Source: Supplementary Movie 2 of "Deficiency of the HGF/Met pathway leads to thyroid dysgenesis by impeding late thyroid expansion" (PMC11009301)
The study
The authors use zebrafish lines from a chemical mutagenesis screen for regulators of thyroid development, carrying mutations in hgfa (a gene for the secreted growth factor HGF) or met (its receptor), and ask what this signalling does as the thyroid forms.

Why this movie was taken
It is one of a set of live recordings of the thyroid in wild-type, hgfa mutant and met mutant embryos. This one is a single living embryo homozygous for the hgfa K80X stop-gain mutation, in the Tg(tg:EGFP) line, in which the thyroglobulin promoter drives green fluorescence that labels the thyroid. One panel, ventral view, anterior to the left, so caudal is to the right. Filming started at 56 hours post-fertilisation and covered about 16 h; the clock at lower right counts from the start of filming and reads 15:30 h at the end. Scale bar 30 µm.

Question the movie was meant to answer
How do the shape, size and position of the green-labelled thyroid primordium change, if at all, over this period in an embryo with mutated hgfa?

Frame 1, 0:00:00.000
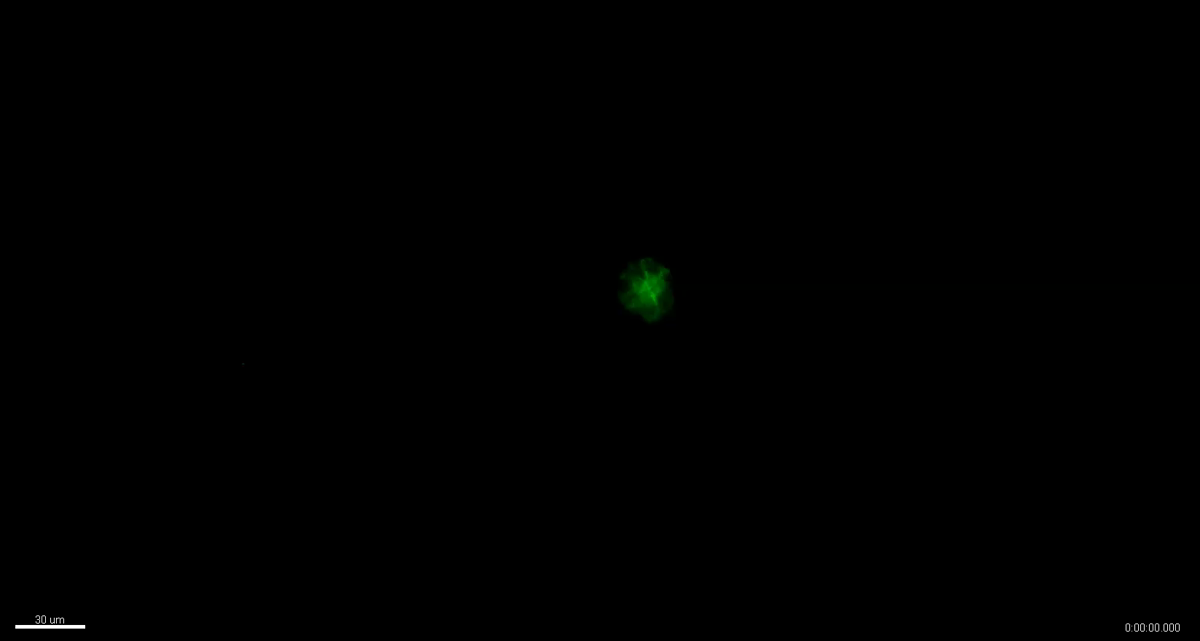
The thyroid primordium of this hgfa K80X embryo is a single compact cluster of follicular precursors that have already begun to differentiate, since they drive EGFP from the thyroglobulin promoter, the gene for the thyroid hormone precursor protein. It is roundish, about 23 µm along the anterior–caudal axis and 27 µm across it, with a lobed edge probably set by individual cells, and no labelled cells trail caudally. The brighter streaks near its centre could be narrow cells converging on a common apical point, as in an early follicle, but overlap of cells in depth could look the same.

From other work, zebrafish thyroid precursors bud from the ventral pharyngeal floor from about 36–40 hours and express tg before they relocate [PMC8213386]. Between 55 and 100 hours the compact primordium expands rapidly along the pharyngeal midline, with bilateral cords of cells caudally that later segment into follicles [PMC5884836]. HGF is secreted and activates the receptor tyrosine kinase Met, which in many epithelia promotes motility, loosened contacts and branching. The K80X stop comes early in the protein, so it probably removes functional Hgfa.

Differentiation has therefore started without normal Hgfa. In the study's wild-type recording the primordium is already a wedge about 32 µm long with two short caudal prongs when filming starts, so this round, prong-free shape may already be a difference, though each recording shows one embryo.

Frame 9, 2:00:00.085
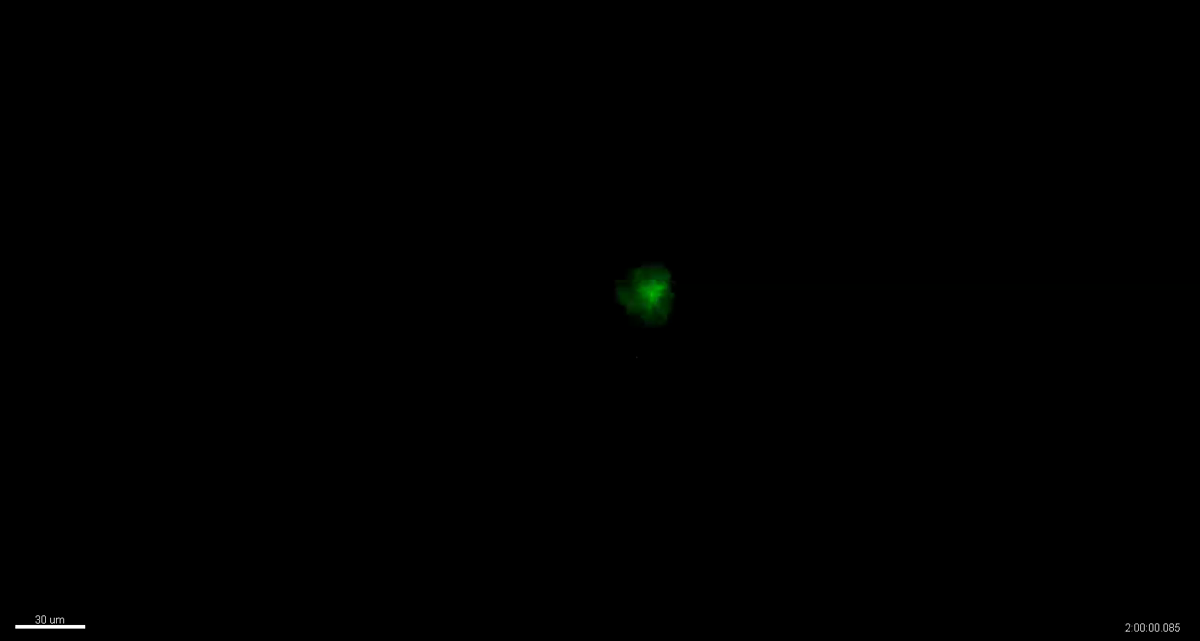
The hgfa mutant primordium stays a single cohesive cluster and has not begun to spread caudally: no labelled cell leaves it, and it measures about 25 by 25 µm. The whole cluster swings roughly 5 µm forward in the first hour and back again by 2:00, both edges together, which is probably passive displacement rather than migration.

Whether cells rearrange inside the group is uncertain. By about 1:45 the anterior side looks like a dimmer, blunt wedge while the brightest EGFP lies closer to the caudal margin, and the central streaks have merged into one bright core. Cells shifting against one another could do this, as could a tilt in depth, but the video's fine detail softens after the first frames, which can also merge streaks and erode a dim anterior rim. No lumen or apical surface is shown.

In the study's wild-type recording at the same time, the primordium is already about 43 µm long with two caudal arms. The lack of extension here therefore fits a need for Hgfa, with one embryo of each kind.

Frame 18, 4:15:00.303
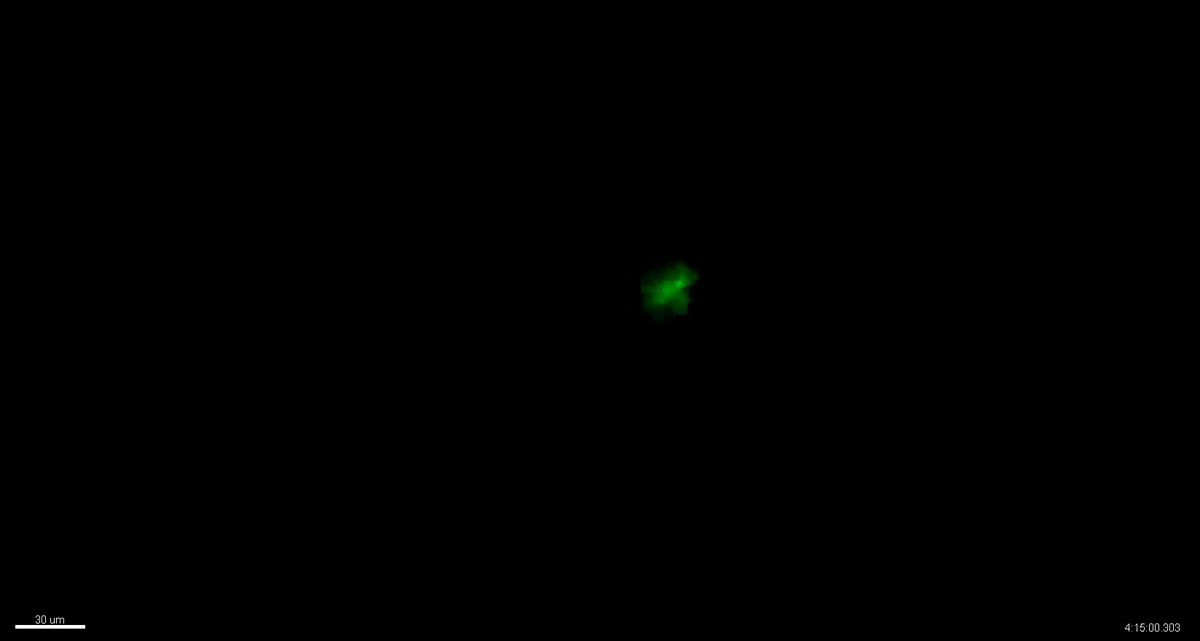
The hgfa mutant primordium now lies about 10 µm further caudal, but as a unit: its anterior and caudal edges advance by the same amount, mostly after 2:45, and it remains roughly 25 by 26 µm. About a third of the shift comes in one 15-minute step, between 3:30 and 3:45, when the whole cluster also moves sideways by about 2 µm. So sudden a move of the entire group suits passive displacement by the surrounding pharynx or drift of the embryo better than migration. No labelled cell separates and the group does not lengthen.

The caudal margin becomes notched. The notch is just visible at 2:45 and clear at 3:00, between lobes that persist, and one lobe protrudes by 4:15. At 3:00, when detail is sharpest, the anterior side is a smooth, dim, rounded margin, so the earlier wedge was probably not a real shape. It looks blunter by 3:45, as the image softens. The strongest EGFP changes from a central core to an oblique band reaching into the protruding lobe, which weakens the earlier suggestion of packing around one shared centre.

The lobes probably reflect cell boundaries with limited local motility, or a change in the cluster's orientation; they are not yet a caudal column of cells.

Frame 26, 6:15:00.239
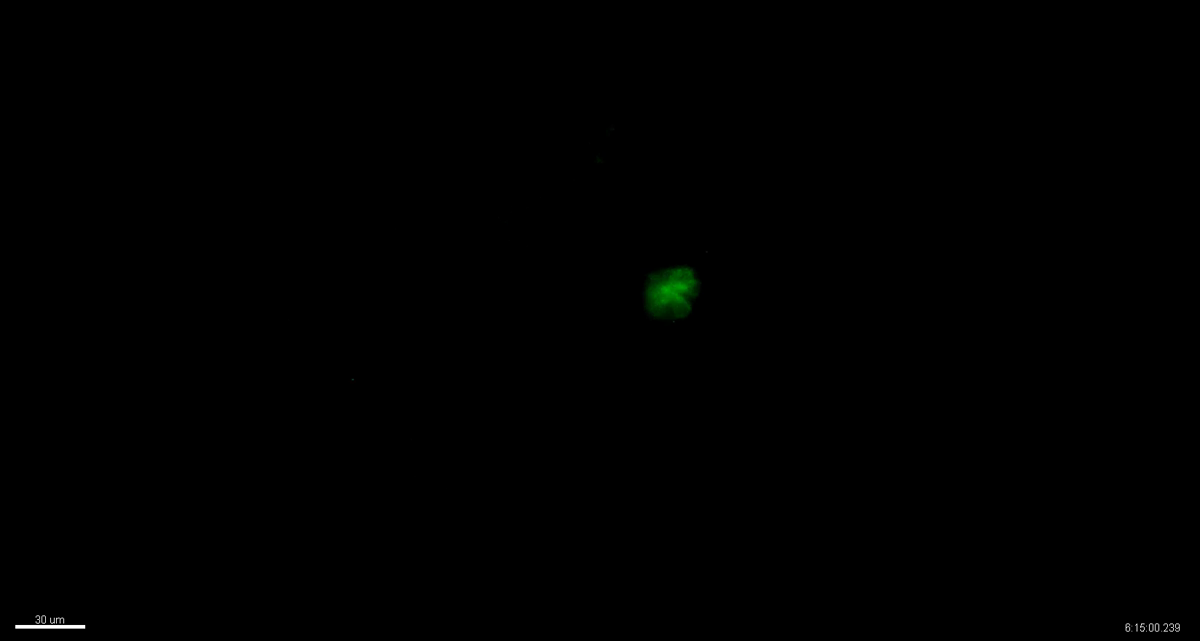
The hgfa mutant primordium stops advancing and stays compact instead of extending. Its caudal edge holds to within about 1 µm, so the earlier caudal shift was not the start of continuous migration. The cluster measures about 24 by 23 µm, and no labelled cell has left it.

The caudal lobes do not lead a column. Their outline softens around 5:00, but fine detail is poor until 6:00, when it sharpens and a cleft stands between two rounded lobes, close to where the notch lay at 3:00. The cleft and lobes may therefore have been there throughout, marking a boundary between cells or small cell groups that still adhere, rather than being drawn back and remade. The oblique EGFP band gives way to a central bright area with arms reaching outward. That partly revives the idea of cells converging on a shared centre, but it too appears with the sharper image, and no lumen is visible.

The cells therefore show no net spreading and perhaps little rearrangement. By this time the study's wild-type primordium has extended to about 60 µm with two caudal arms, so the contrast is clear, though in single embryos.

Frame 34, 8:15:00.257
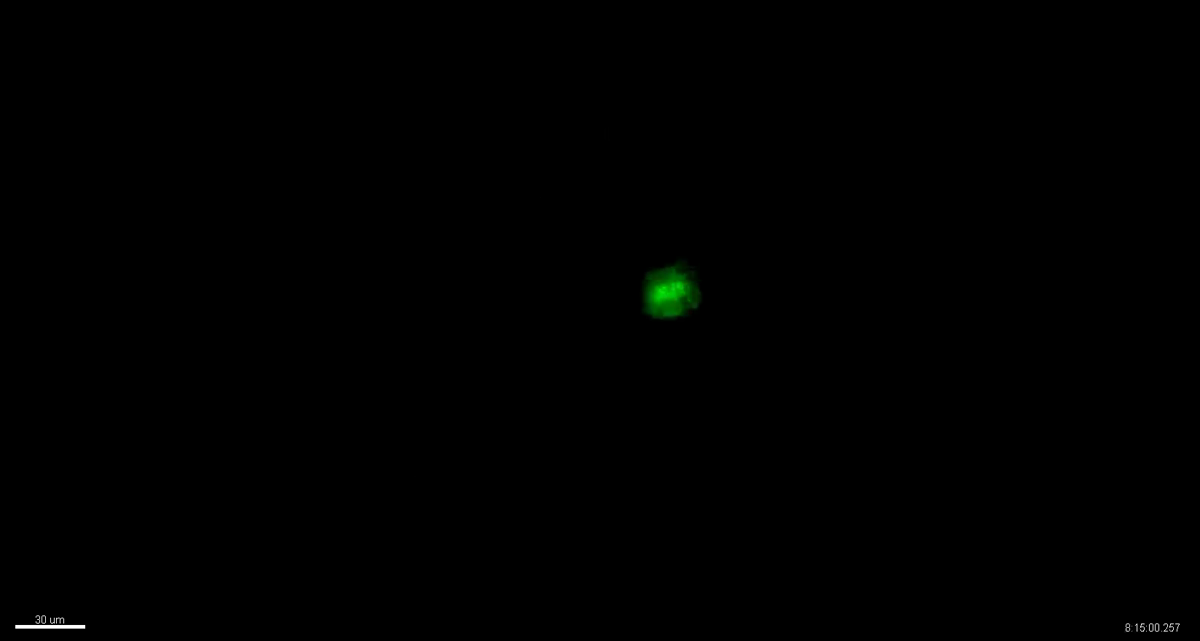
The hgfa mutant primordium still does not spread: more than eight hours into filming, roughly 64 hours post-fertilisation, its anterior and caudal edges stay within about 1 µm of where they were at 6:15. It measures about 25 by 24 µm, and no labelled cell leaves it caudally.

The caudal side changes locally. The cleft between the two lobes persists to about 7:30, but dim material is faintly visible in it from about 7:00, and by 8:15 this is a dim, rounded bulge. The cleft was therefore not the start of the cluster splitting. A neighbouring cell probably moved into it, or a dimly labelled cell already there brightened into view; a slight turn of the cluster would look similar. The faint fringe along one lateral side at 8:15 looks streaked, as from movement during scanning, so it is not evidence of protrusions.

Total EGFP climbs steadily by about half over these two hours, with a strong central patch and a dim rim. Continued thyroglobulin promoter activity, with stable EGFP accumulating, is the simplest explanation, though cells stacking in depth could contribute. No lumen is resolved.

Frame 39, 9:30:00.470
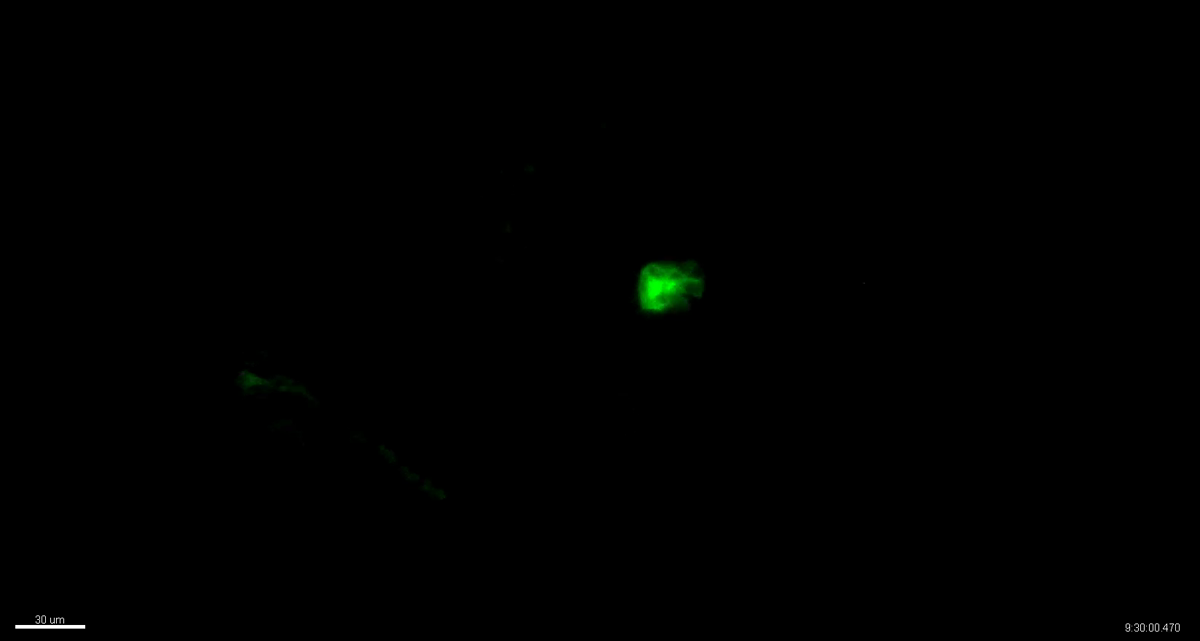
The hgfa mutant primordium changes shape, giving the first hint of elongation: it now measures about 28 µm along the anterior–caudal axis and 22 µm across. Both ends contribute, the anterior edge moving forward by about 3 µm and the caudal edge backward by about 2 µm, so the cluster has lengthened slightly without migrating, and no labelled cell has left it.

The caudal cells form a taper ending in short, dim lobes, clear at 9:00, with a notch between them that deepens by 9:30. Strong EGFP now sits anteriorly, with arms reaching into these lobes, and total EGFP has risen by about a third since 8:15. Some caudal cells are therefore probably stretching or loosening from neighbours, showing limited motility without normal Hgfa.

Faint strands become visible by 9:00, mainly far anterior to the thyroid and more weakly to both sides. No labelled cells pass between, so they are probably autofluorescent surface or jaw tissue. They could mean a change of depth or orientation, or just tissue now bright enough to show, so they do not settle whether tilt produced the new outline. Whether the lobes persist will be the test.

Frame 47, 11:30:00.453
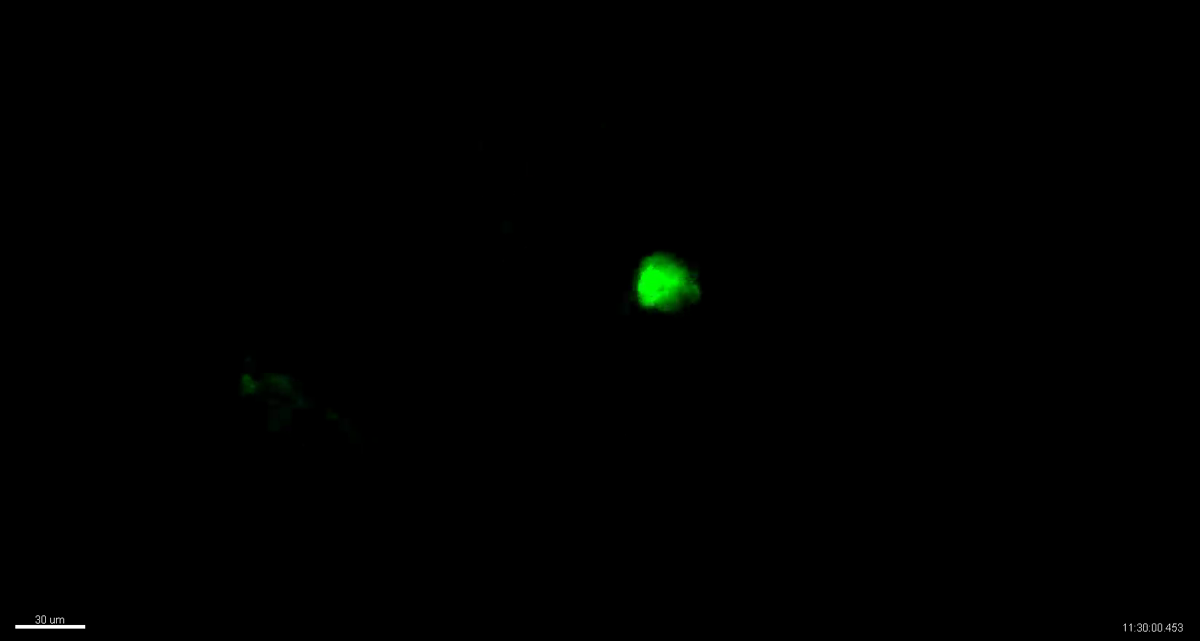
The hgfa mutant primordium broadens instead of building on its slight elongation: by about 67.5 hours post-fertilisation it measures roughly 29 by 25 µm, mainly because it has widened by about 3 µm across the midline axis. Its caudal edge lies about 1 µm forward of its 9:30 position, and no labelled cell has left it.

The whole cluster also moves to and fro. It edges about 3 µm forward by 10:30, then jumps back about 3 µm caudally in one 15-minute step at 11:00. The faint anterior strands hold still meanwhile, so this is probably local displacement, perhaps by movement of the adjacent heart or jaw, rather than drift of the whole embryo. It is not migration.

The caudal lobes do not extend. The notch between them becomes indistinct by about 10:15, one dim lobe lingers to 10:45, and by 11:15 it is a short, blunt point on a broader body. The caudal cells are probably reshaping while still adhering to the group, though rotation, stacking in depth or softened video detail could also alter the outline.

Strong EGFP spreads from a small patch across much of the anterior half, total EGFP rising by nearly half, consistent with continued thyroglobulin promoter activity without spreading. Near-saturation now hides cell boundaries and any lumen. A very faint patch beside the anterior margin from 10:15 is too weak to call a migrating cell.

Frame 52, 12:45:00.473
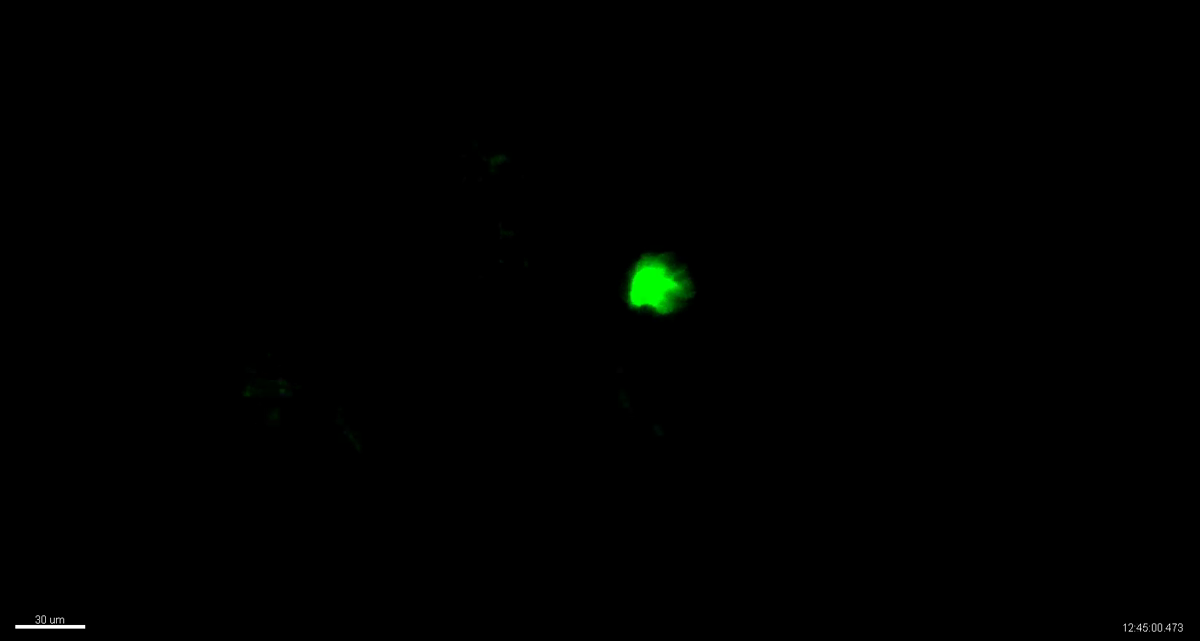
The hgfa mutant primordium still keeps its cells together and does not spread: at about 69 hours post-fertilisation it measures roughly 29 by 26 µm, and no labelled cell leaves it caudally. Its anterior and caudal edges both lie about 3 µm further forward, mostly by 11:45, so the cluster shifts slightly as a unit, against the expected direction. The faint anterior strands barely move at that step, so local passive displacement is more likely than drift of the whole embryo.

The caudal point is gone by 12:00, when detail sharpens and the caudal side is a broad, dim margin, so it was not a leading cell. By 12:30 a notch indents one lateral side of the anterior half and deepens by 12:45, probably at a boundary between adhering cells.

Strong EGFP consolidates into a large anterior core with short caudal arms. About a quarter of the labelled area is now saturated. Total EGFP has risen by at least 15%, consistent with continued thyroglobulin promoter activity and EGFP accumulation, but the abrupt filling-in of the core at 12:00 is mostly clipping of the signal rather than a burst of expression. Saturation still hides any lumen.

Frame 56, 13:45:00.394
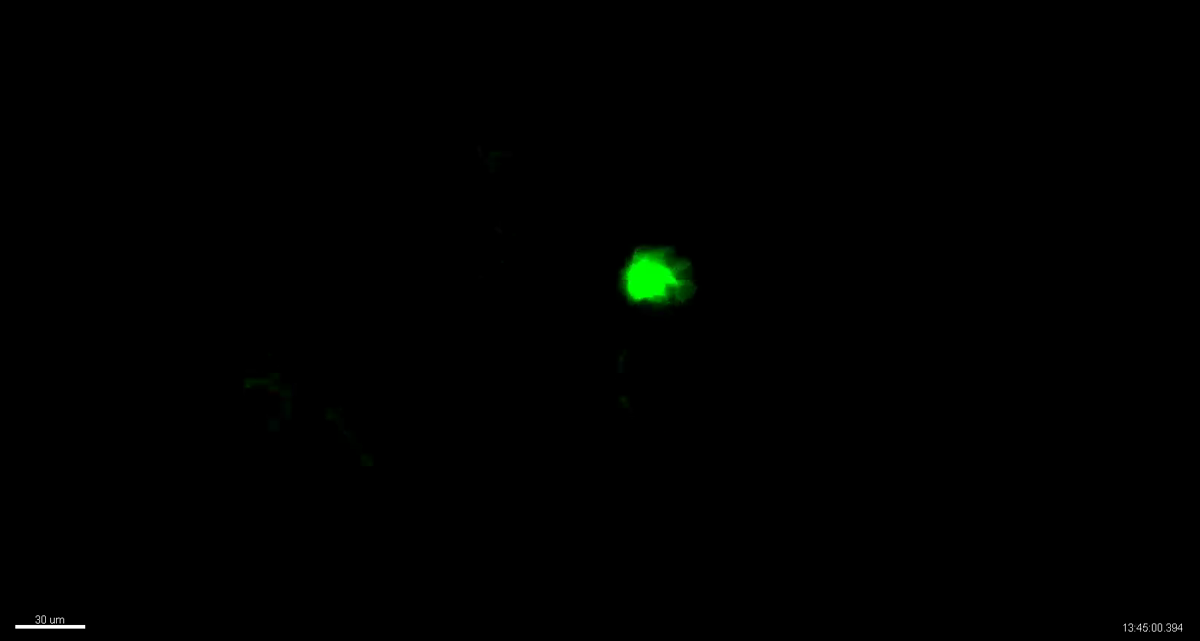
The hgfa mutant primordium lengthens slightly again without spreading: at nearly 70 hours post-fertilisation it measures roughly 31 by 24 µm. The gain comes mainly from the anterior edge, about 2 µm further forward, while the caudal edge stays within 1 µm and no labelled cell leaves it. The cluster also shifts sideways by about 3 µm, mostly after 13:15, which is probably passive displacement or drift.

The lateral notch fills by 13:15, so like the earlier clefts it did not start a split. The caudal side forms a dim taper, then at 13:45 resolves into two rounded lobes with a cleft between them. Each is about 7–8 µm wide, so they could be single cells still adhering to the group. They are seen only at this last time, and a small tilt could also expose them.

The strong EGFP core becomes rounder and stays anterior. The dim caudal cells may have accumulated less EGFP or lie deeper, so their dimness does not establish weaker differentiation.

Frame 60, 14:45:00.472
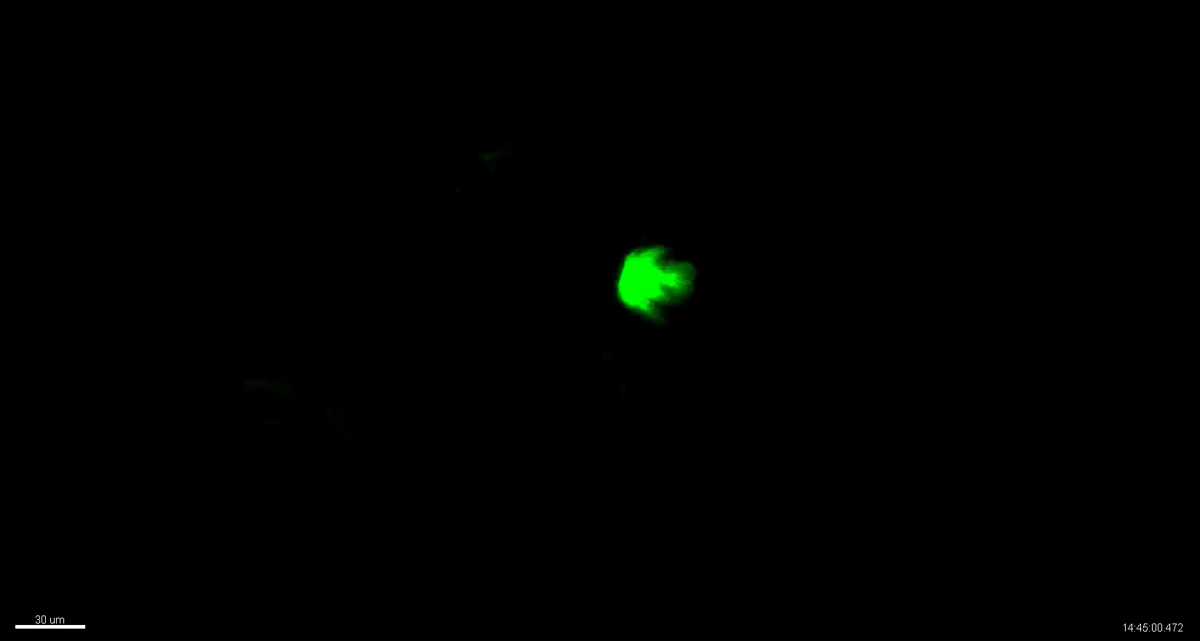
The hgfa mutant primordium fans out at its sides and still does not extend caudally: by nearly 71 hours post-fertilisation it measures about 33 µm both along and across the anterior–caudal axis. Almost all the gain is in width, about 8 µm on one side. There, a dim lobe appears by 14:15, then lengthens and brightens into an oblique point. The opposite side sharpens into a shorter point, while the caudal edge stays within about 1–2 µm. No labelled cell detaches.

The two caudal lobes persist to 14:30, so they were not a single-frame effect. At 14:45 the boundary between them is indistinct and they look like one broad, brighter lobe, which may be softened video detail rather than fusion. Cells at the rim are therefore probably stretching outward while anchored to the EGFP-rich anterior core, showing some motility without normal Hgfa but no coordinated caudal direction. Total EGFP rises by over a quarter, so dim cells already at the rim, or deeper cells exposed by tilt, could also be coming into view. The lateral lobe is the largest protrusion so far; whether it lasts will show if it is more than a brief change of outline.

